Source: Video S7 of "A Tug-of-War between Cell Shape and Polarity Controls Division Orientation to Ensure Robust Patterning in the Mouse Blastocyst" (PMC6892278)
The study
The authors image living mouse embryos in 3D, measure cell shape, volume, lineage and division, and alter cell shape by isolating cells or by squeezing cells or whole embryos, to test what sets division orientation.

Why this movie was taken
Embryos were compressed for 15 h from the compacted 8-cell stage, then released; the first divisions afterwards are compared with those of uncompressed controls. Left, control; right, compressed, filmed after release. Top, XY view; bottom, orthogonal YZ view of the same embryo. Green, H2B-GFP (nuclei and chromosomes); red, mT (plasma membrane). Controls were imaged by light-sheet, released embryos apparently by confocal microscopy. Clocks (hh:mm, probably from start of compression) differ: control 20:00 to 22:15, compressed 16:30 to 21:00, over 10 frames (about 15 and 30 min apart if evenly spaced). Scale bar probably 20 µm, as in the related figure.

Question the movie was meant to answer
In each embryo, what shape are cells before dividing, in which direction do they divide, and where do the daughters lie?

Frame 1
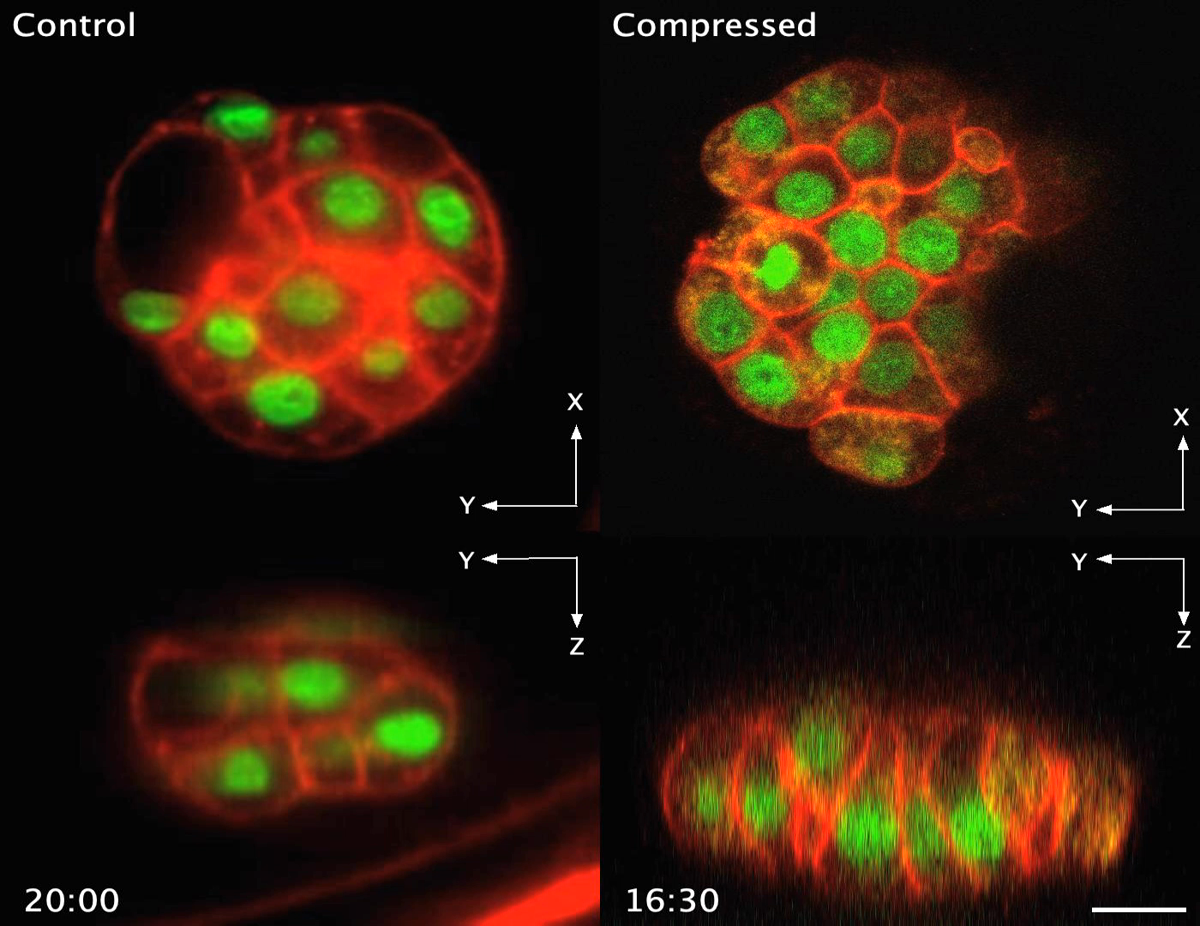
A mouse embryo at this stage sets aside an outer epithelium, the future trophectoderm, around inner cells that normally form the inner cell mass. Outer cells are polarised, and sodium-driven fluid transport behind their tight junctions inflates the blastocoel. A division along the surface tends to give two outer daughters, while one perpendicular to it can place a daughter inside, so spindle direction bears on cell position and fate. In many animal cells the spindle follows the cell's long axis. The experiment tests whether a shape changed by squeezing redirects division once the squeeze is removed.

The control is already an early blastocyst: a cavity sits to one side, bordered by thin outer cells with flattened nuclei, while rounder nuclei lie in the cell mass beside it. Its H2B-GFP nuclei all look interphase here.

The released embryo, probably about 1.5 h after release, is still a broad, irregular slab with no obvious cavity in these planes. In YZ many cells stand tall and narrow along Z, the former squeezing axis if the plates lay in XY, although axial blur exaggerates their height. They may have lengthened as the load came off. One rounded cell has condensed chromatin and has entered mitosis; its division axis cannot yet be read.

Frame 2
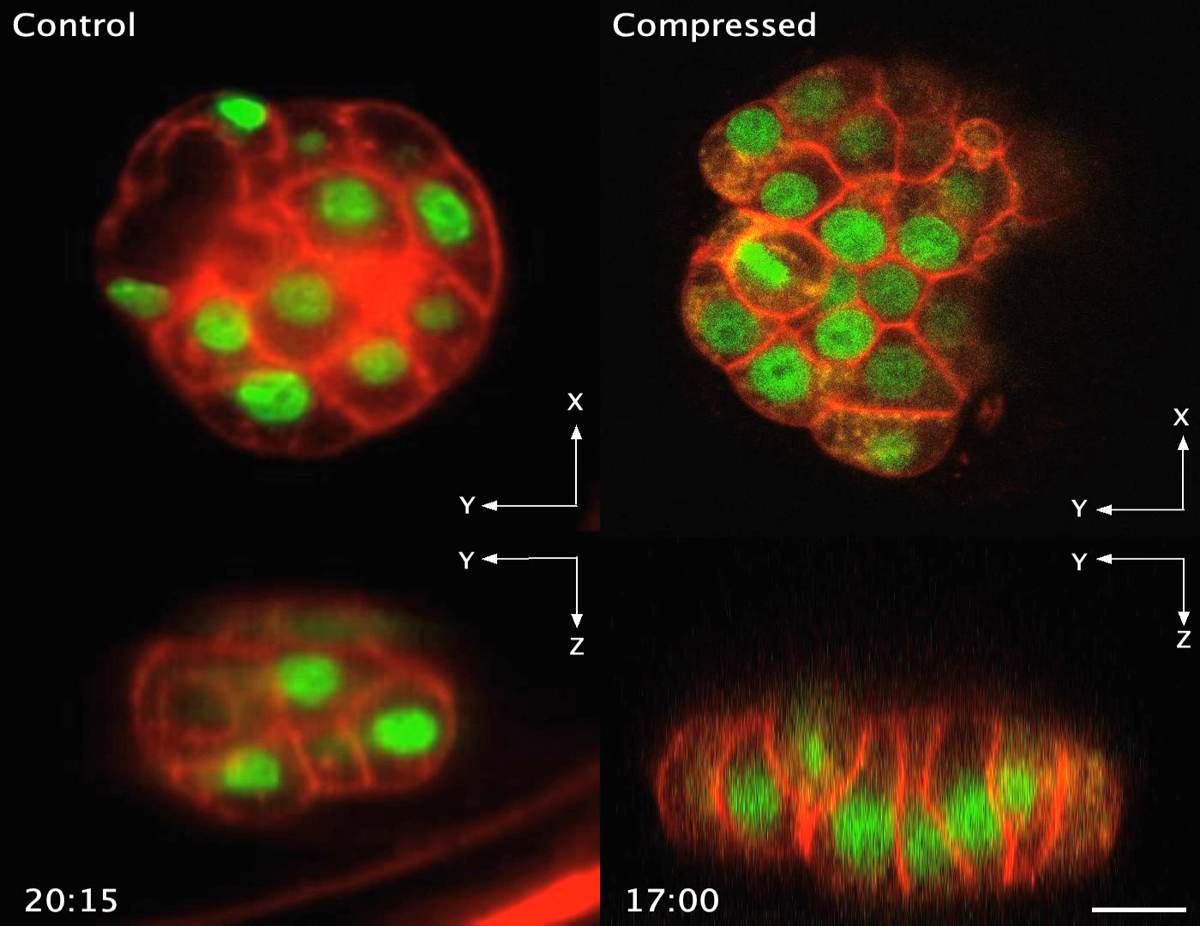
In the released embryo, the mitotic cell has gone from a condensed clump to an ordered plate. Its H2B-GFP now forms one bar about 13 µm long inside a still rounded, undivided cell. A thin band beside the bar is mostly mT signal, so it is membrane or cytoplasm rather than a sister chromatid set, and anaphase is not shown. The bar lies off-centre toward the embryo margin, so an early anaphase set with its sister out of plane cannot be excluded. Either way the spindle should lie across the bar, with a sizeable component in XY, though any Z tilt is unknown. In YZ, a nucleus near the upper surface has become small and narrow, probably through condensation or because the section now cuts it elsewhere. Its neighbours remain tall along Z.

The control's blastocoel has partly shrunk: its wall is crumpled and the cavity is less open in both views, although the embryo's outline has barely shrunk. In other work, blastocysts lose fluid when tight junctions leak, often as outer cells divide. One outer nucleus beside the cavity is now compact and bright, possibly condensing for mitosis, but a link to the shrinkage is only a guess.

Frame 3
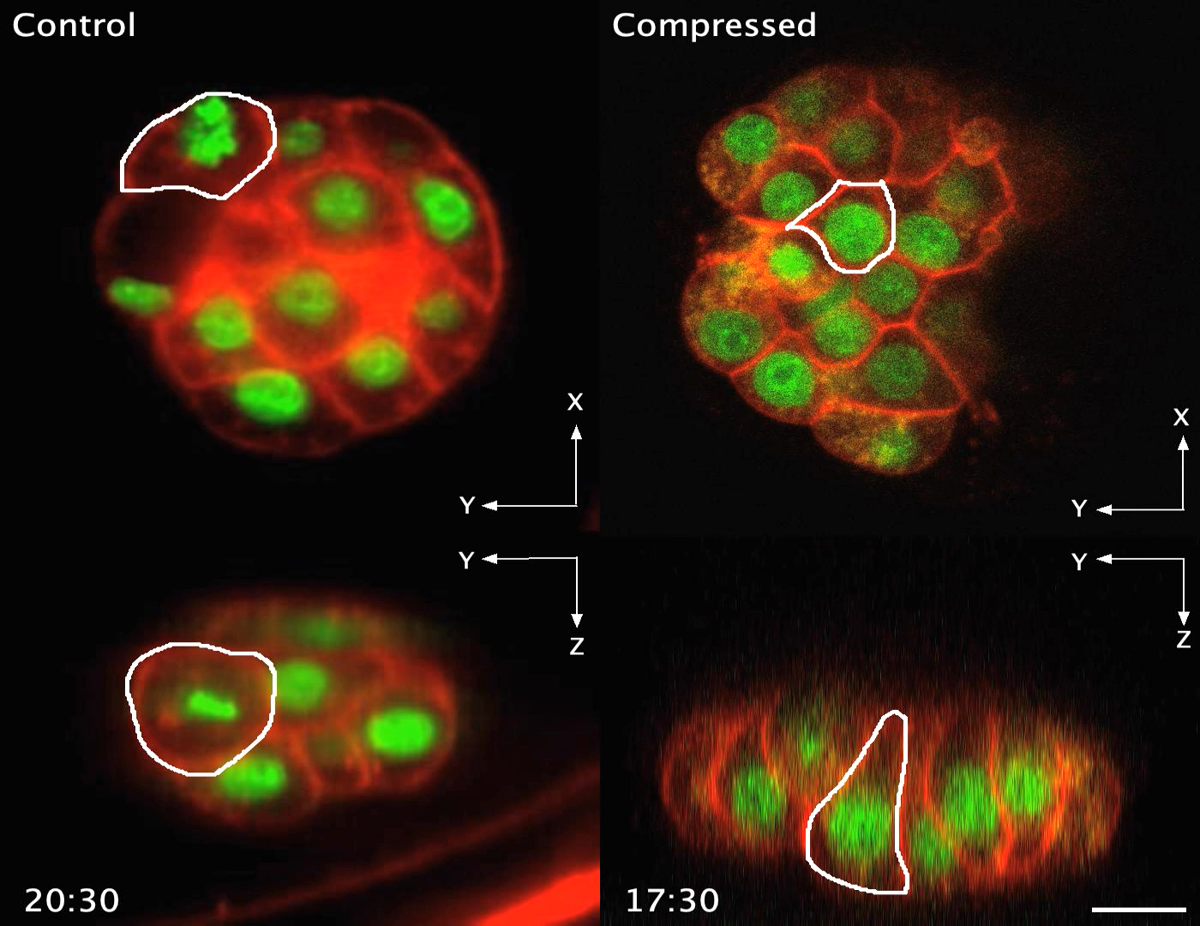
In the control, the outer cell beside the blastocoel has entered mitosis, confirming the earlier hint of condensation. Its chromosomes form a ragged mass in XY but a thin bar in YZ, tilted about 15° from level. This fits a forming or complete metaphase plate seen nearly face-on in XY, so the spindle probably runs mainly along Z. Here Z lies roughly along the embryo surface, an orientation that would favour two outer daughters. In XY the cell is still stretched along the surface, about 1.7 times longer than wide, so rounding is incomplete. It is fuller and bulges into the cavity, so some of the shrinkage I described at 20:15 may have been this cell rounding up.

In the released embryo, the earlier mitotic cell has left its spindle stage. One compact nucleus now lies on the inner side of where the bar stood, as expected of one daughter after anaphase across the bar; the sister is not clear in this plane. The newly outlined cell is still in interphase: compact in XY but tall and tapered along Z, about 39 µm by 22 µm, nearly spanning the slab, with its nucleus in the wider part. If shape guides its spindle, it should divide along Z.

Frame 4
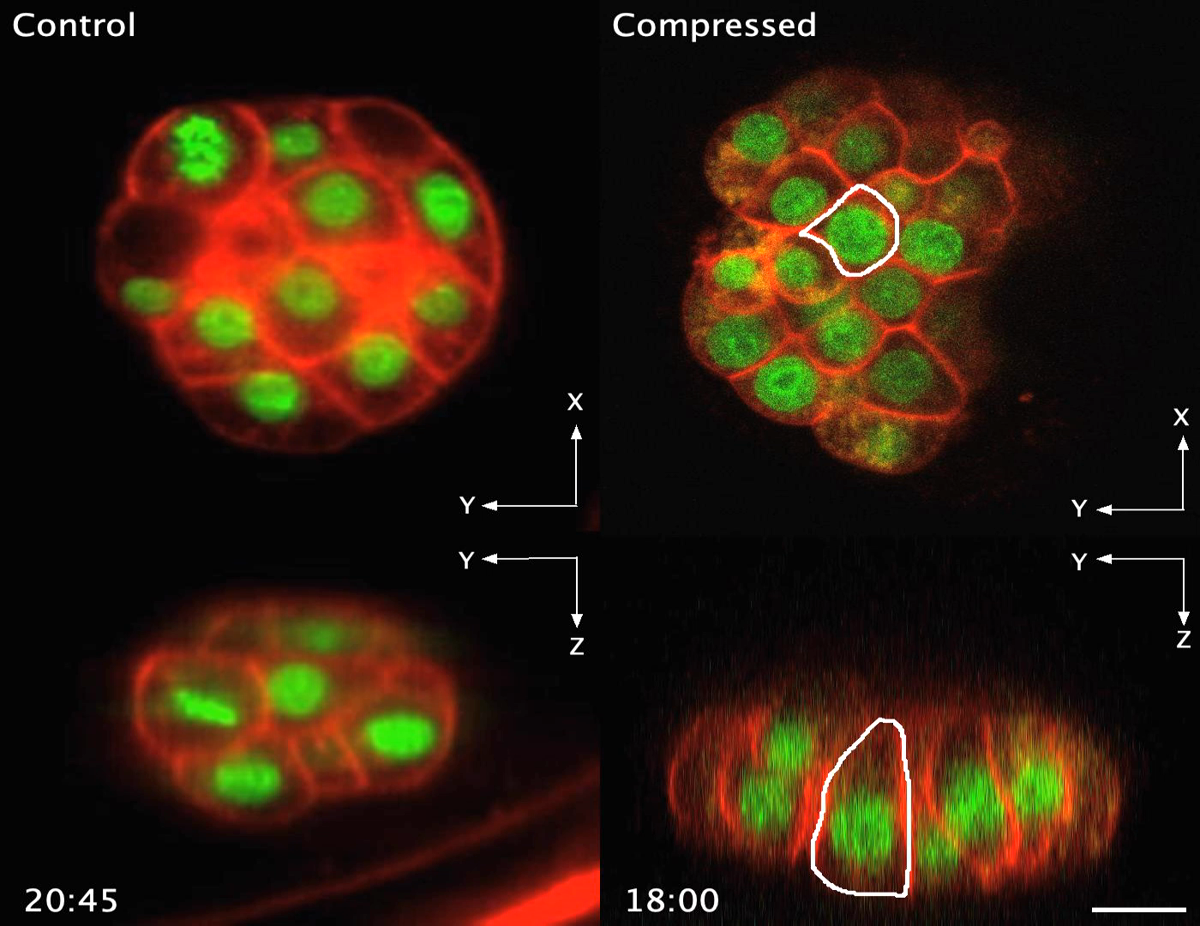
In the control, the outer cell has rounded up and settled into metaphase. Its tapered edge beside the blastocoel has drawn in, and its chromosomes form a lobed disc in XY but a clean, slightly tilted bar in YZ. Sister chromatids have not separated, and the plate keeps the tilt it had 15 minutes earlier, so the spindle looks steady, mainly along Z. With the cell now nearly round in both views, its present shape offers little guidance; any shape cue was probably set before rounding.

In the released embryo, the first mitotic cell has probably finished dividing: a small bright nucleus, the likely missing sister, now lies closer to the margin than the one seen earlier, which has a paler, rounder, interphase look. They sit side by side in XY, supporting a division with a strong component in that plane. This cell was already rounded when first seen, so it does not test the shape rule. The outlined cell remains in interphase and tall along Z, though broader toward its tapered end.

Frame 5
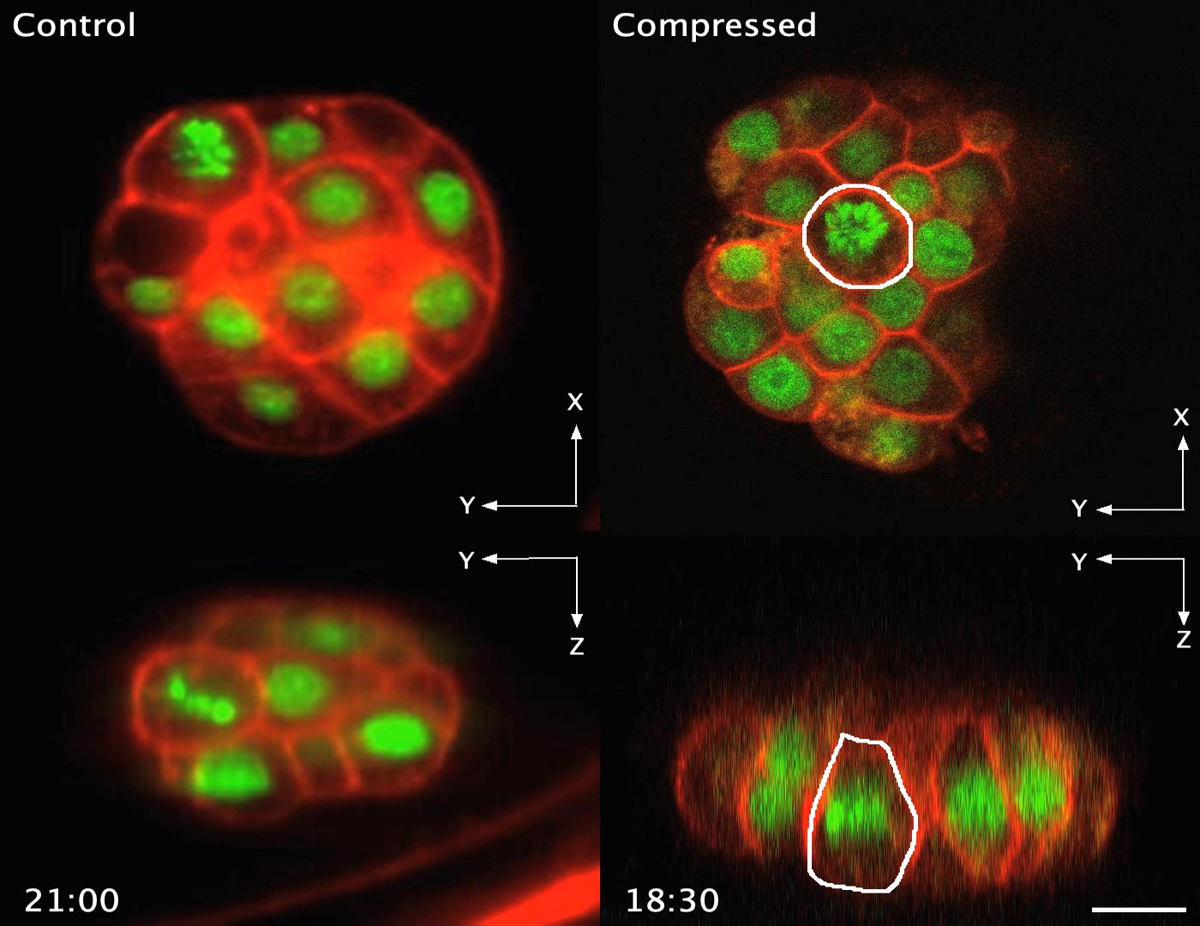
In the released embryo, the tall outlined cell has entered mitosis within this half hour. Its chromosomes form a rosette in XY and a level band in YZ, as expected of a late prometaphase or metaphase plate seen face-on and then edge-on. The spindle should therefore run mainly along Z, the cell's long axis before rounding, as the earlier shape-based prediction required. Axial blur would thicken this band rather than flatten it, which strengthens the reading. The cell has lost its angular outline and become round and wider in XY, but in YZ it is still about 1.5 times taller than wide, down from about 1.9, so rounding has not fully erased its elongation. Only chromosome separation can confirm the axis.

The control cell is still in metaphase, at least 30 minutes after its chromosomes began to align. Its plate is slowly tipping: the row of chromosomes in YZ has steepened from about 15° at 20:30 to 25°, and the disc in XY has turned as well. Taking both views together, the spindle now leans about 27° from Z, still mainly along Z but no longer steady. Probably the spindle checkpoint is still holding back anaphase.

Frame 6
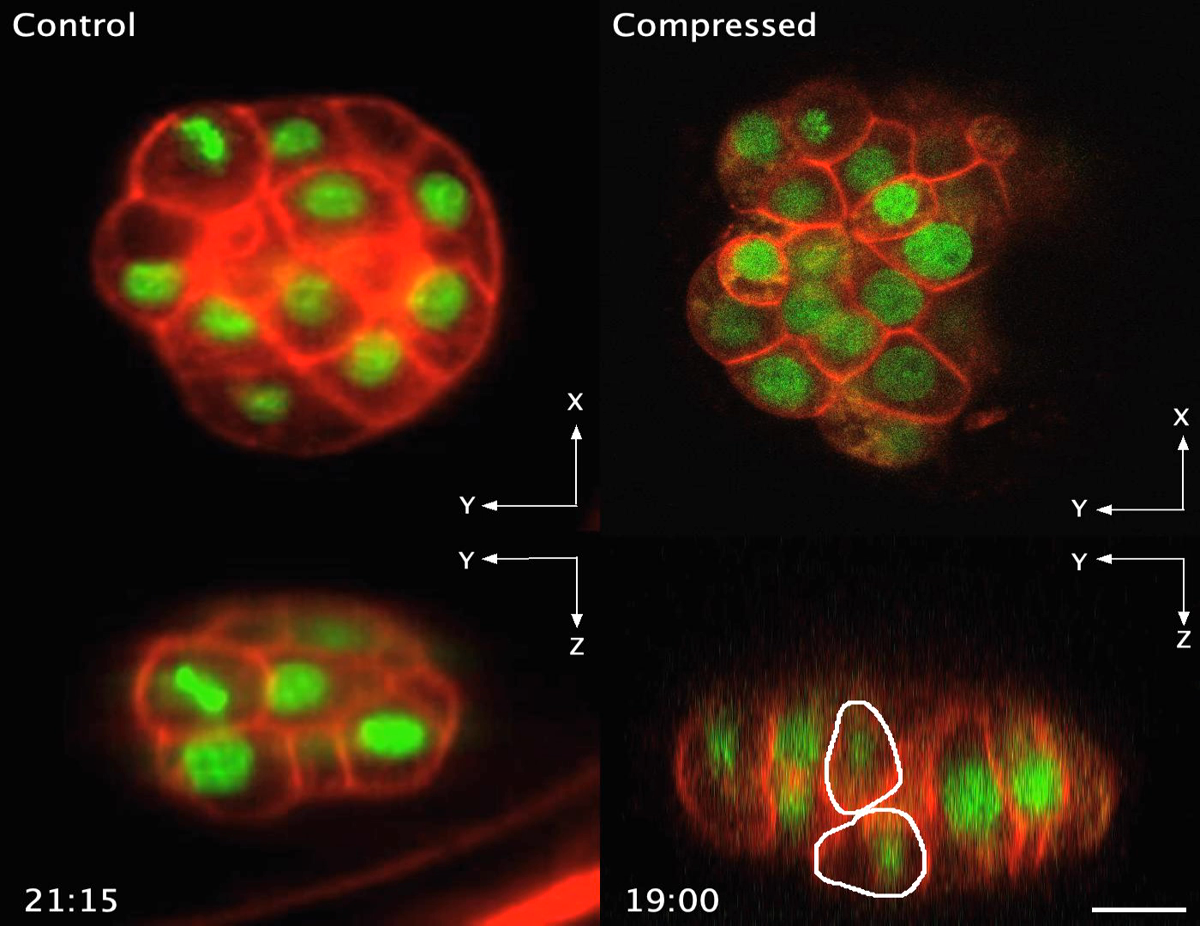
In the released embryo, the outlined cell has divided along Z, as its tall interphase shape predicted. Two daughters, outlined by the authors, now lie one above the other in YZ, each with a small, faint, narrow nucleus; the line joining these nuclei runs within about 16° of Z in that section. In XY the mother's chromosomes and round outline have left the plane and neighbouring membranes meet there, as expected if the daughters lie above and below it. Anaphase fell between frames, so the axis is read from daughter position. The mother spanned nearly the whole slab, so both daughters may face outside, but this is not shown. Near the margin, another rounded cell shows a ragged cluster of condensed chromatin only about half as wide as the outlined cell's rosette was. It may be entering mitosis, or this may be one daughter set seen end-on.

The control cell's chromosomes have tightened into one bar, still unseparated. The bar is oblique in XY and steeper in YZ, at about 37°, so the spindle now leans roughly 45° from Z. The turn that began slowly is gathering pace.

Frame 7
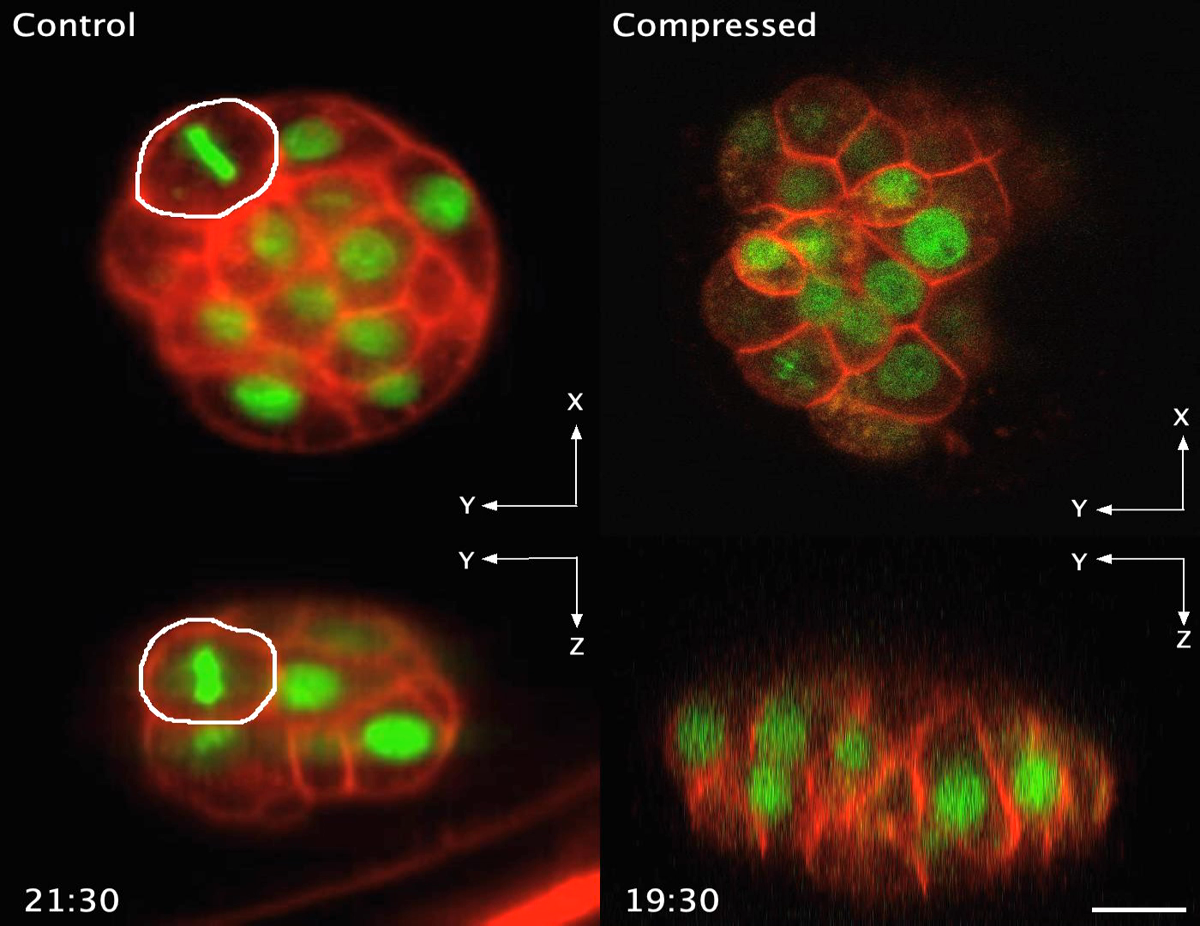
In the control, the metaphase spindle has swung round. The chromosomes now form one straight, tight plate that stands nearly along Z in YZ, so the spindle has gone from about 45° to about 85° from Z in 15 minutes. Two nuclei deeper in that view have moved only a micrometre or two, so the embryo as a whole has not rolled. The dividing cell itself has risen a few micrometres, though, and the nucleus beneath it has faded from the section, so some turning of the cell body is possible. The plate runs inward from the surface, and the spindle lies mostly in XY, along the surface and close to the rounded cell's slightly longer axis. Cortical dynein pulling on astral microtubules is the probable cause. Division from here should favour two outer daughters, but chromatids have not separated.

In the released embryo, the upper daughter's nucleus looks rounder and brighter, as if re-forming; the lower one is no longer distinct in this section. The marginal nucleus with ragged chromatin at 19:00 is now pale and diffuse, so it was probably leaving mitosis. A different marginal cell now has condensed, ragged chromatin and has entered mitosis, and the nucleus of the cell beside it has left the plane.

